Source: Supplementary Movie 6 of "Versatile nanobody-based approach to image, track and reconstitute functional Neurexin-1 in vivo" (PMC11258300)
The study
The authors use the ALFA system, a short peptide tag plus a nanobody (NbALFA) that binds it inside living cells, to study where the synaptic adhesion protein Neurexin-1 (Nrx-1) goes and how it works in Drosophila larvae.

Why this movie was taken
It is a control for live imaging of ALFA-tagged Nrx-1. Dissected third-instar larvae express untagged Nrx-1 and cytosolic NbALFA-mScarlet in motor neurons (BG380-Gal4), so the nanobody has no ALFA tag to bind. Temperature-sensitive Gal80 limits expression, to lower the mScarlet background. Genotype: BG380-Gal4/Y; tub-Gal80ts/UAS-Nrx-1/+; UAS-Nb-mScarlet/+. Single greyscale panel, taken to be the mScarlet signal; a close-up of Movie 5, which covers the proximal regions of motor neurons. One frame every 5 s for 10 min (printed clock 0 to 595 sec). Scale bar 10 µm. The legend says two-photon; the methods describe a laser scanning confocal for the ventral nerve cord, so the microscope is unsure.

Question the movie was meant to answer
How is the mScarlet signal distributed in these neurons without an ALFA tag, and does any of it move over 10 min?

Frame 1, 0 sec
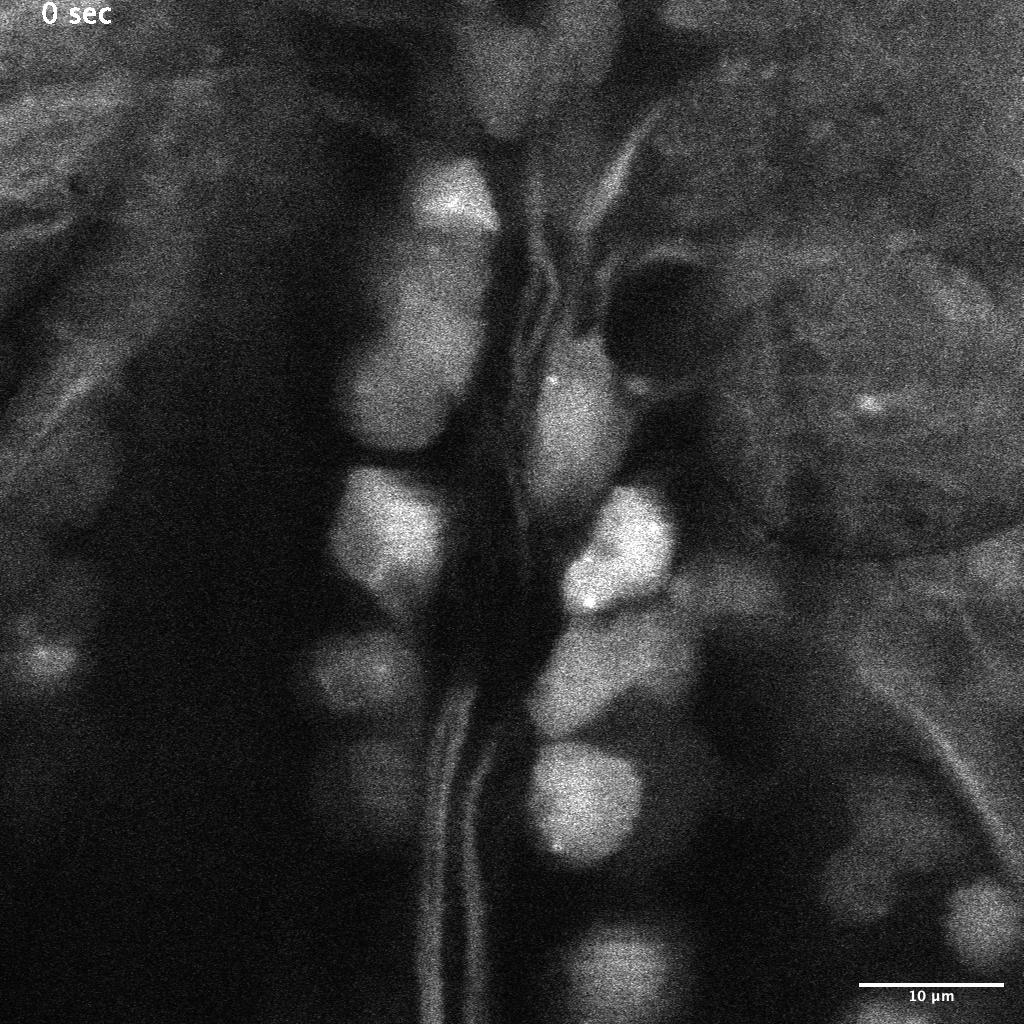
Motor neurons of the larval ventral nerve cord probably make up most of this scene: their cell bodies flank the midline, and their neurites enter neuropil or leave through nerves toward muscle. Neurons make Nrx-1, a transmembrane adhesion protein, in the soma and send it out through the secretory pathway; long-range axonal delivery generally relies on microtubule motors. Here the overexpressed Nrx-1 has no ALFA tag and is invisible. NbALFA-mScarlet, made on cytosolic ribosomes, has nothing to bind, so it should simply diffuse. The test is whether the reporter alone produces puncta or movement that could be mistaken for Nrx-1 cargo.

At the start, the reporter fills most somata almost evenly, with no membrane rim. Few show a darker region the size of a nucleus, so this small fusion protein probably enters nuclei too. The exception is a bright soma across the midline, with a rounded lobe about half as bright and 3–5 µm across: a nucleus that admits less reporter, or a dimmer neighbour overlapping it. Neighbouring cells differ strongly in brightness, which probably reflects uneven Gal4/Gal80ts expression as well as focal depth. Slender processes along the midline and fibres at the sides carry smooth signal, consistent with cytosolic filling, and the neuropil has a faint haze.

The signal is not perfectly uniform: a few bright specks sit near the edges of somata, and another lies in the lateral neuropil. They may be reporter aggregates or degradative compartments, since mScarlet tolerates acid fairly well. One frame cannot show whether they move.

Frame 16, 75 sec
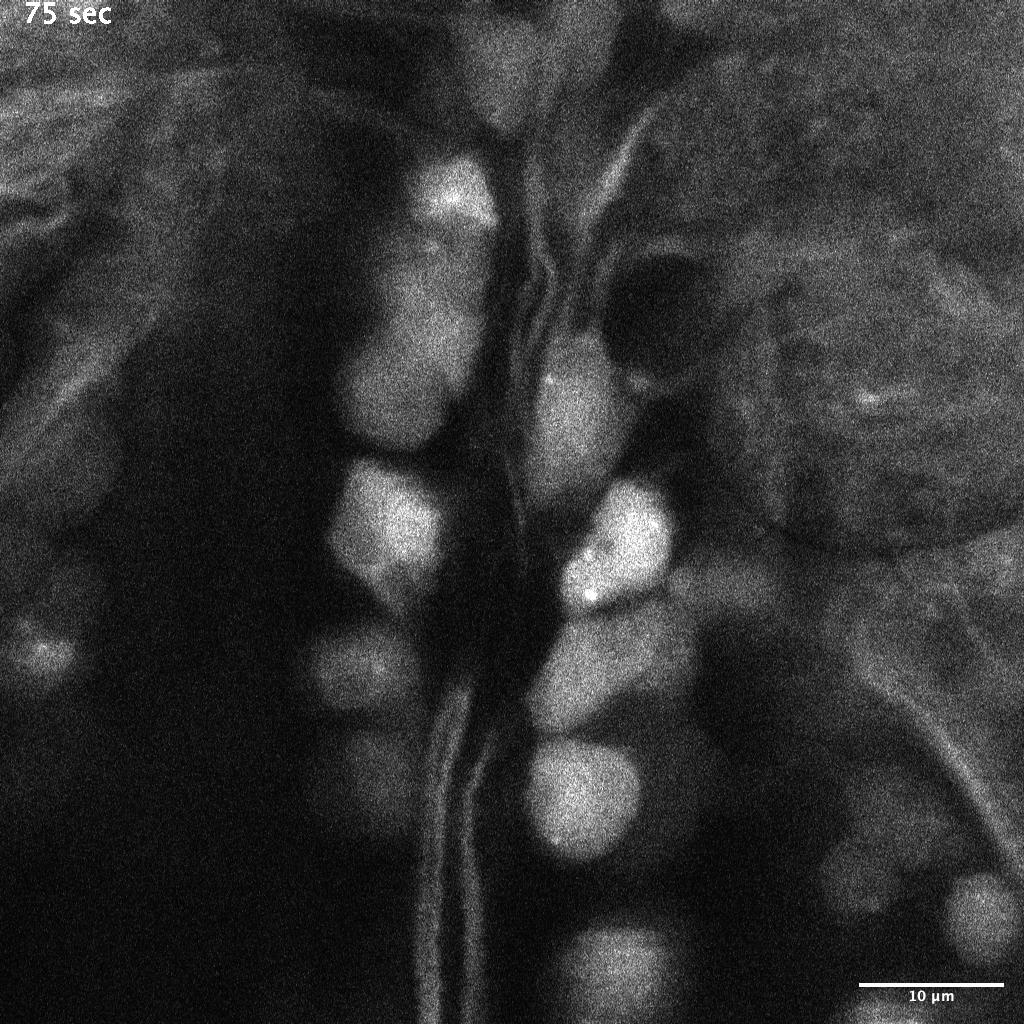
The neurons keep the reporter close to a steady state over these 75 s, and none of it visibly travels as cargo. Free NbALFA-mScarlet, roughly 40 kDa, should cross a soma within seconds, so nearly unchanged cell-to-cell brightness does not mean the molecules are still; diffusion simply leaves no net movement to see.

The specks at the soma edges and in the lateral neuropil keep their places and contrast within the tissue, apart from a shared anterior drift of about 0.2 µm. That favours aggregates or parked degradative organelles over transported vesicles, which in fly axons can run at up to about 1 µm/s. The midline and lateral fibres stay smooth, although sparse or dim cargo could be lost in the noise at 5 s sampling.

The brightest soma holds a small hollow, about 1–1.5 µm across, that excludes the reporter. It has been present from the start at much the same depth of contrast, so it is probably a lasting vacuole or nucleolus rather than something newly formed.

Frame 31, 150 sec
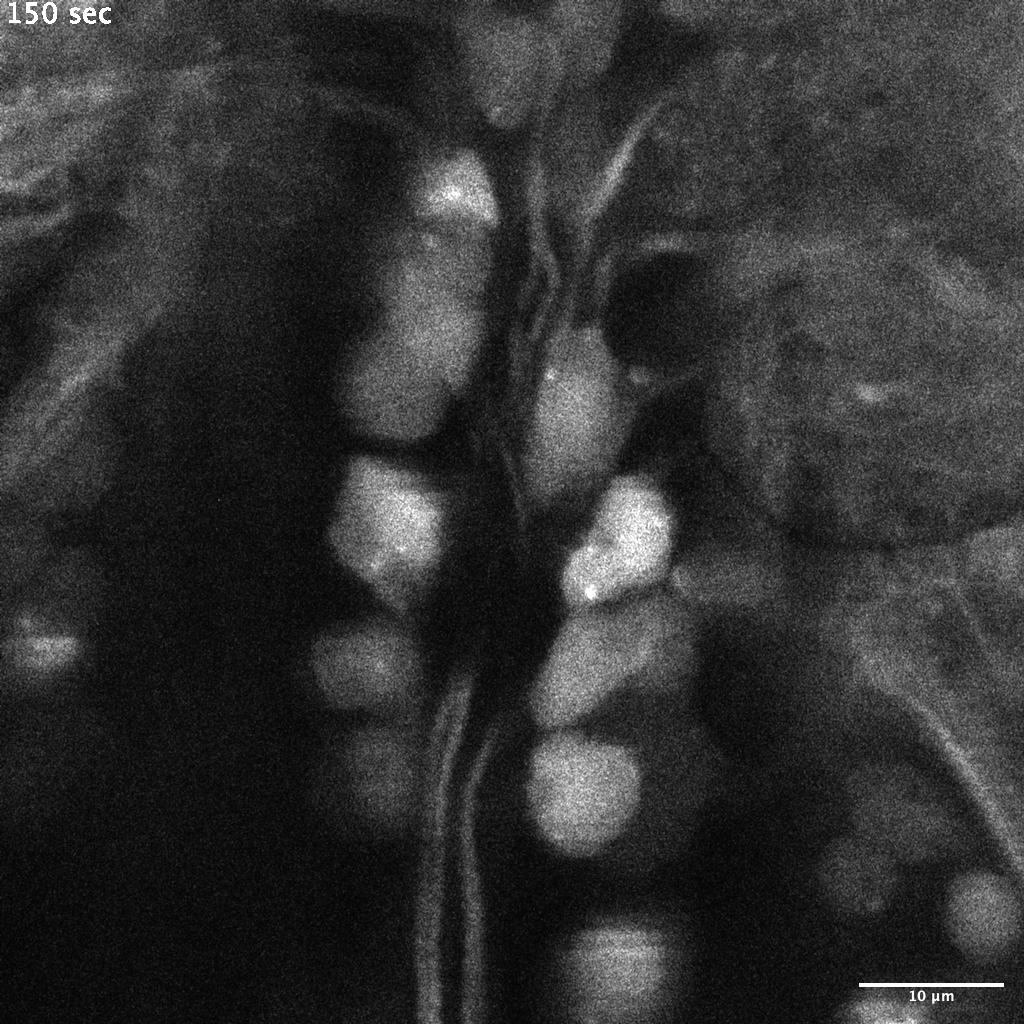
The neurons still keep NbALFA-mScarlet as an unbound pool at 150 s, and no discrete spot travels along the midline or lateral fibres. Smooth filling of these processes is what unbound cytosolic protein should give. Soma brightness has begun to diverge: the most posterior soma is about 10% brighter than at 75 s, while the spindle-shaped soma just anterior to the brightest one and the anterior chain across the midline are 3–8% dimmer. Nothing passes between these cells, so a slowly shifting focal depth explains this better than reporter redistribution.

The brightest soma keeps its large edge speck and its hollow in the same relative places, and the specks in the spindle-shaped soma, the round posterior soma and the lateral neuropil also stay put. Two and a half minutes in one spot strengthens the case for immobile aggregates or parked degradative organelles, which this movie cannot tell apart.

A faint speck at the edge of the bright soma across the midline becomes clearer over this interval without changing place. Slight movement in depth explains this better than transport or turnover.

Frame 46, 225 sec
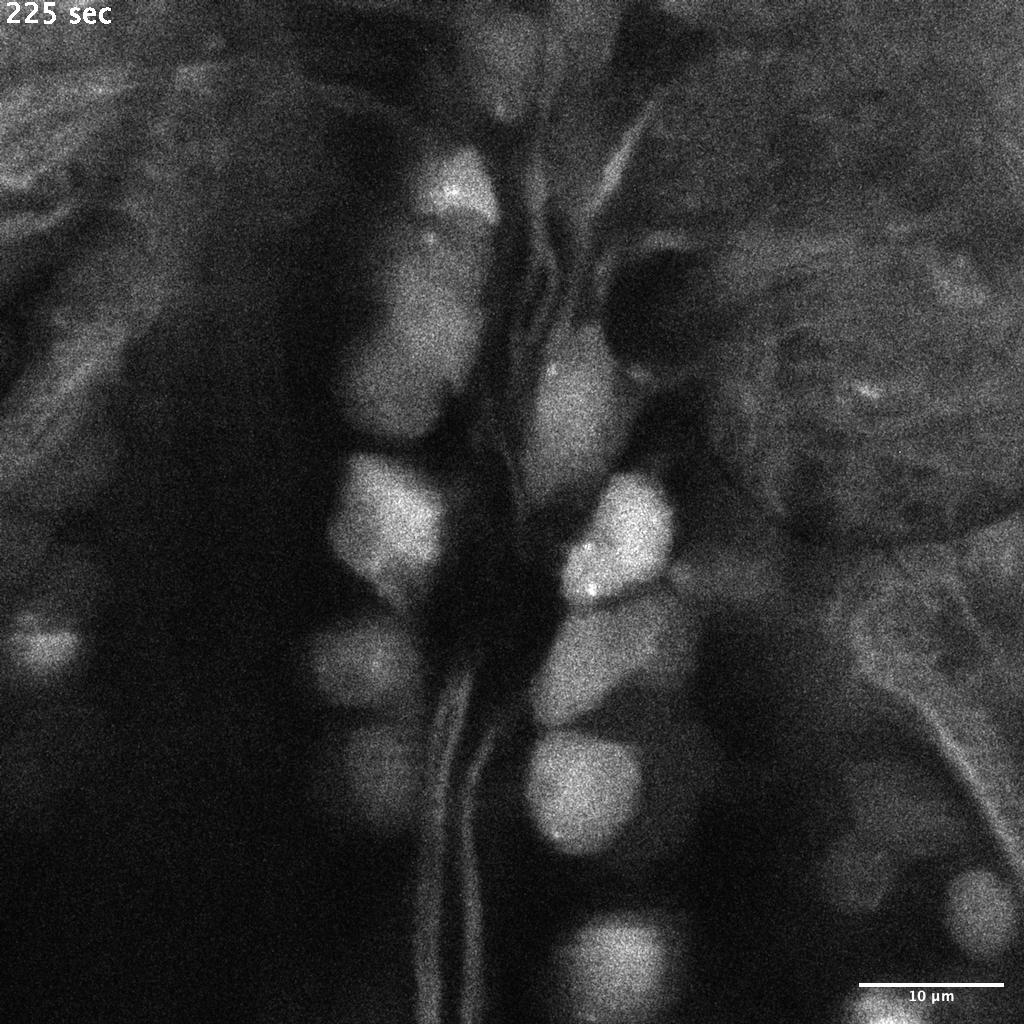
The neurons still hold NbALFA-mScarlet as a freely diffusing pool, and no spot travels along the midline or lateral fibres by 225 s. The slow divergence continues: the brightest and spindle-shaped somata are 4–6% dimmer than at 150 s, and the most posterior soma about 5% brighter.

The large edge speck of the brightest soma and the smaller one in the round posterior soma remain in place at almost steady contrast, nearly four minutes into the recording, as expected of aggregates or parked organelles. The faint speck in the bright soma across the midline has weakened slightly.

The lateral tissue changes most in what it shows. The rounded neuropil border beside the lateral fibre gradually becomes better defined, and the lateral neuropil speck gains a thin limb bowing away from it from about 200 s, so it is starting to look like part of a bent neurite. Beside the midline, a small bead next to a thin process has also become clearer without moving. Lateral tissue and midline somata shift together by only about 0.2 µm, so a different depth coming slowly into focus explains these changes better than reporter flowing into neurites.

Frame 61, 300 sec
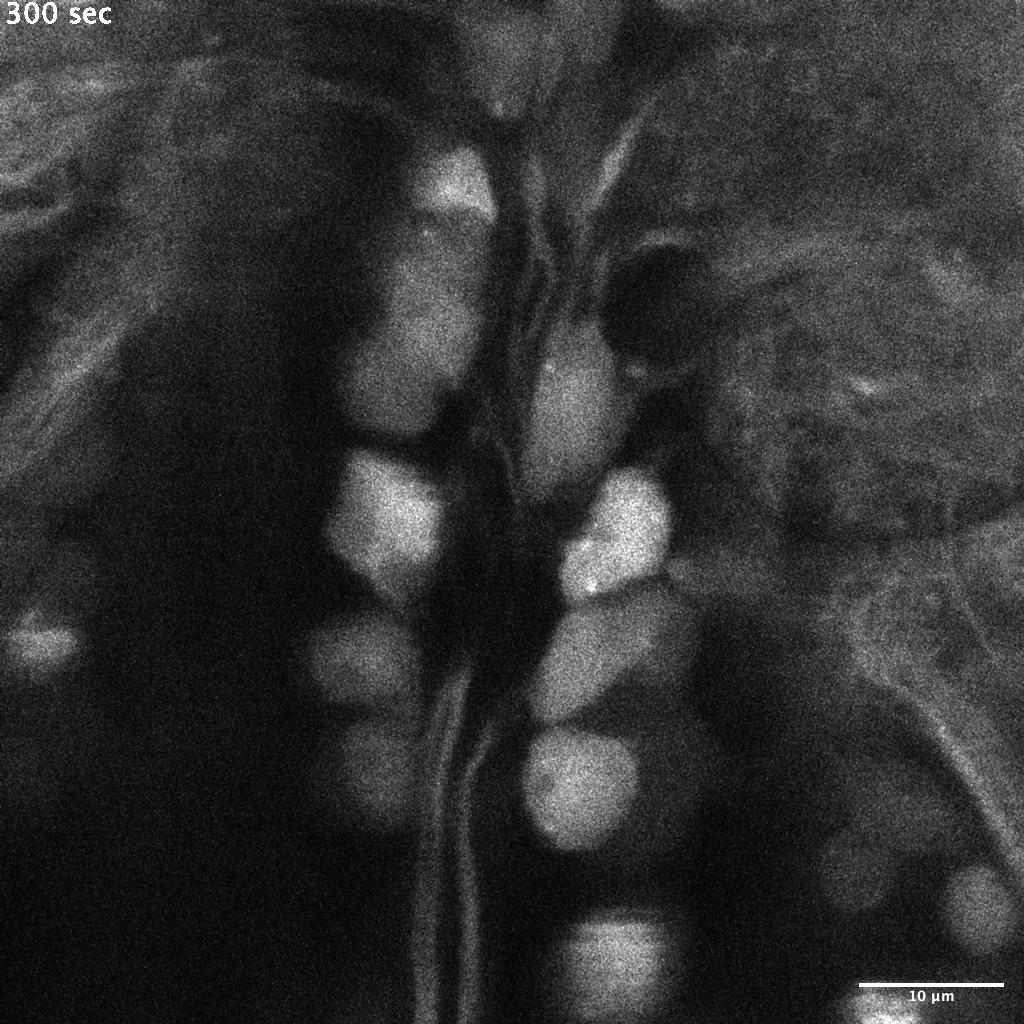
Halfway through the recording, the motor neurons still hold NbALFA-mScarlet as an unbound pool. No spot travels along the midline or lateral fibres, so the reporter alone still produces nothing resembling moving Nrx-1 cargo. Brightness is not constant, though: the brightest, round and spindle-shaped somata have lost about 11–16% since the start, while the most posterior soma has gained about a quarter and the neuropil is level. Bleaching alone would dim them all, so changing focal depth must contribute, with some bleaching possible.

The edge speck of the brightest soma stays as distinct as before, beside an unchanged hollow. The round posterior soma's speck, by contrast, loses about a quarter of its contrast in place. The tissue shifts by only about 0.3 µm, so small focus changes that differ from cell to cell probably explain this.

The round posterior soma's reporter-poor patch near its midline-facing edge deepens steadily, as a fixed vacuole or nucleolus would while coming into focus. The lateral neuropil structure is now a hook, its bright body joined to a bowed limb around a darker centre. This favours a bent neurite or a swelling over an aggregate, although slow remodelling cannot be excluded.

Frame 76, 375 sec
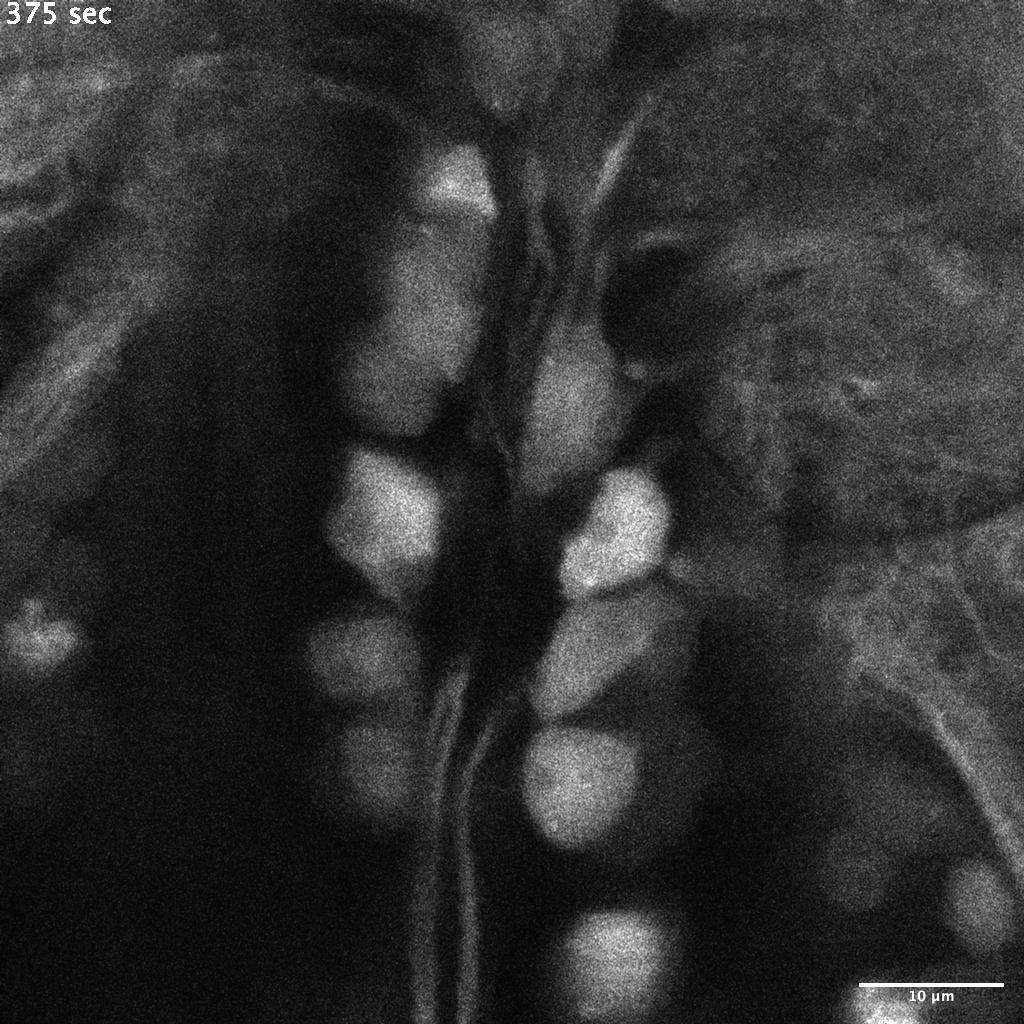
The motor neurons still hold NbALFA-mScarlet as a diffusing pool at 375 s, and the midline and lateral fibres carry no travelling spot. The brightest and spindle-shaped somata dim by another 4–5% over this interval, while the most posterior soma brightens by about 5%.

What changes is mainly which depth of the tissue is in focus. The isolated bright profile far lateral, across the midline from the lateral fibre, continues to broaden, from about 5.2 to 5.7 µm, and now looks two-lobed, with its small neighbouring knob still attached. The lateral fibre begins to resolve from one bright strand into several, as expected of a bundle of neurites cut at a new level. The specks in the spindle-shaped and round somata weaken in place, while the brightest soma keeps its own. Slow, uneven settling of the dissected nerve cord probably explains these better than remodelling or cargo leaving.

The lateral neuropil structure keeps its hook, and the reporter-poor centre, about 1 µm across, is more distinct. It could be a bent neurite, or a swelling around a vacuole or another cell's process. Either way it stays where it was, so it still does not look like moving cargo.

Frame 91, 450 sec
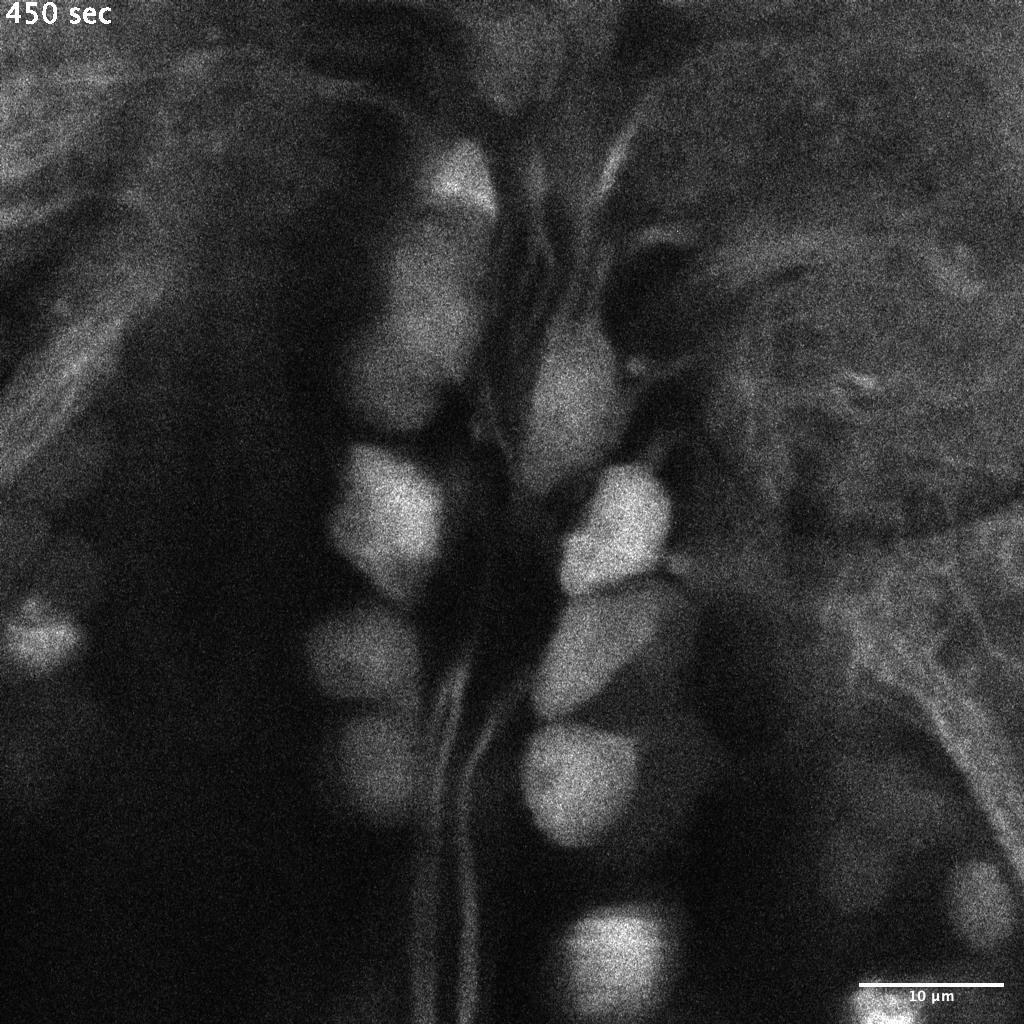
The motor neurons still keep NbALFA-mScarlet as an unbound cytosolic pool at 450 s. Nothing discrete travels along the smooth midline neurites, so the tagless control still gives no moving signal to mistake for Nrx-1 cargo. Soma brightness keeps diverging: the brightest and spindle-shaped somata are now 19–25% below their starting level, and the most posterior soma is about 40% above it.

The lateral neuropil structure keeps the same hooked outline around its reporter-poor centre, which favours a stationary neurite, or a swelling on one, over a mobile aggregate. Nearby, the lateral fibre now resolves into several parallel strands, as a bundle of reporter-filled neurites would at this level. One midline process can also be followed further forward, toward the somata beside it. All three fit the nerve cord continuing to settle rather than reporter flowing in.

The brightest soma's edge speck weakens in place, and its hollow becomes shallower. At the same time a small reporter-poor spot becomes clear inside one soma of the anterior chain across the midline. Hollows therefore occur in at least three somata, which fits an ordinary structure such as a nucleolus or vacuole.

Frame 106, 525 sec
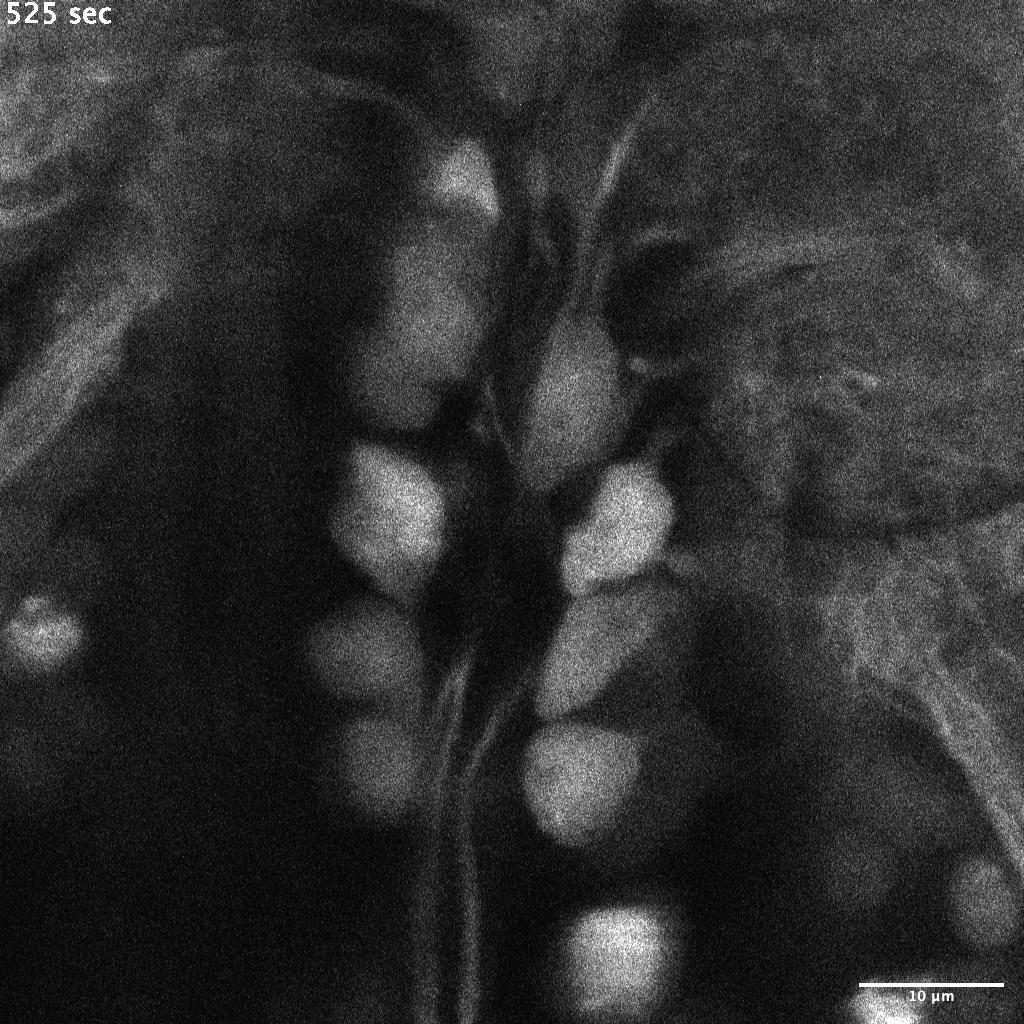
The motor neurons still hold NbALFA-mScarlet as a freely mixing pool at 525 s. No discrete spot runs along the paired midline neurites, so nearly nine minutes have produced no reporter movement resembling Nrx-1 cargo. The most posterior soma brightens by a further 9% or so over this interval, while the brightest and spindle-shaped somata lose about 5%.

The round posterior soma keeps its reporter-poor patch, about 1–1.5 µm across, at steady contrast near the midline-facing edge. Its fixed place supports a lasting vacuole or nucleolus that excludes the reporter, though the movie cannot say which. The brightest soma's edge speck has faded to a faint trace in the same place.

The lateral neuropil structure stays hooked around its dim centre, though its bright body is a little dimmer, and the far-lateral profile keeps its lobed body and knob. Beside the midline, the bead next to a thin process, about 1.5 µm across, is now at its sharpest and has not travelled along the process. It could be a swelling of a neurite or another process seen end-on. Midline somata move only about 0.2 µm, so slight, uneven tissue movement probably continues.

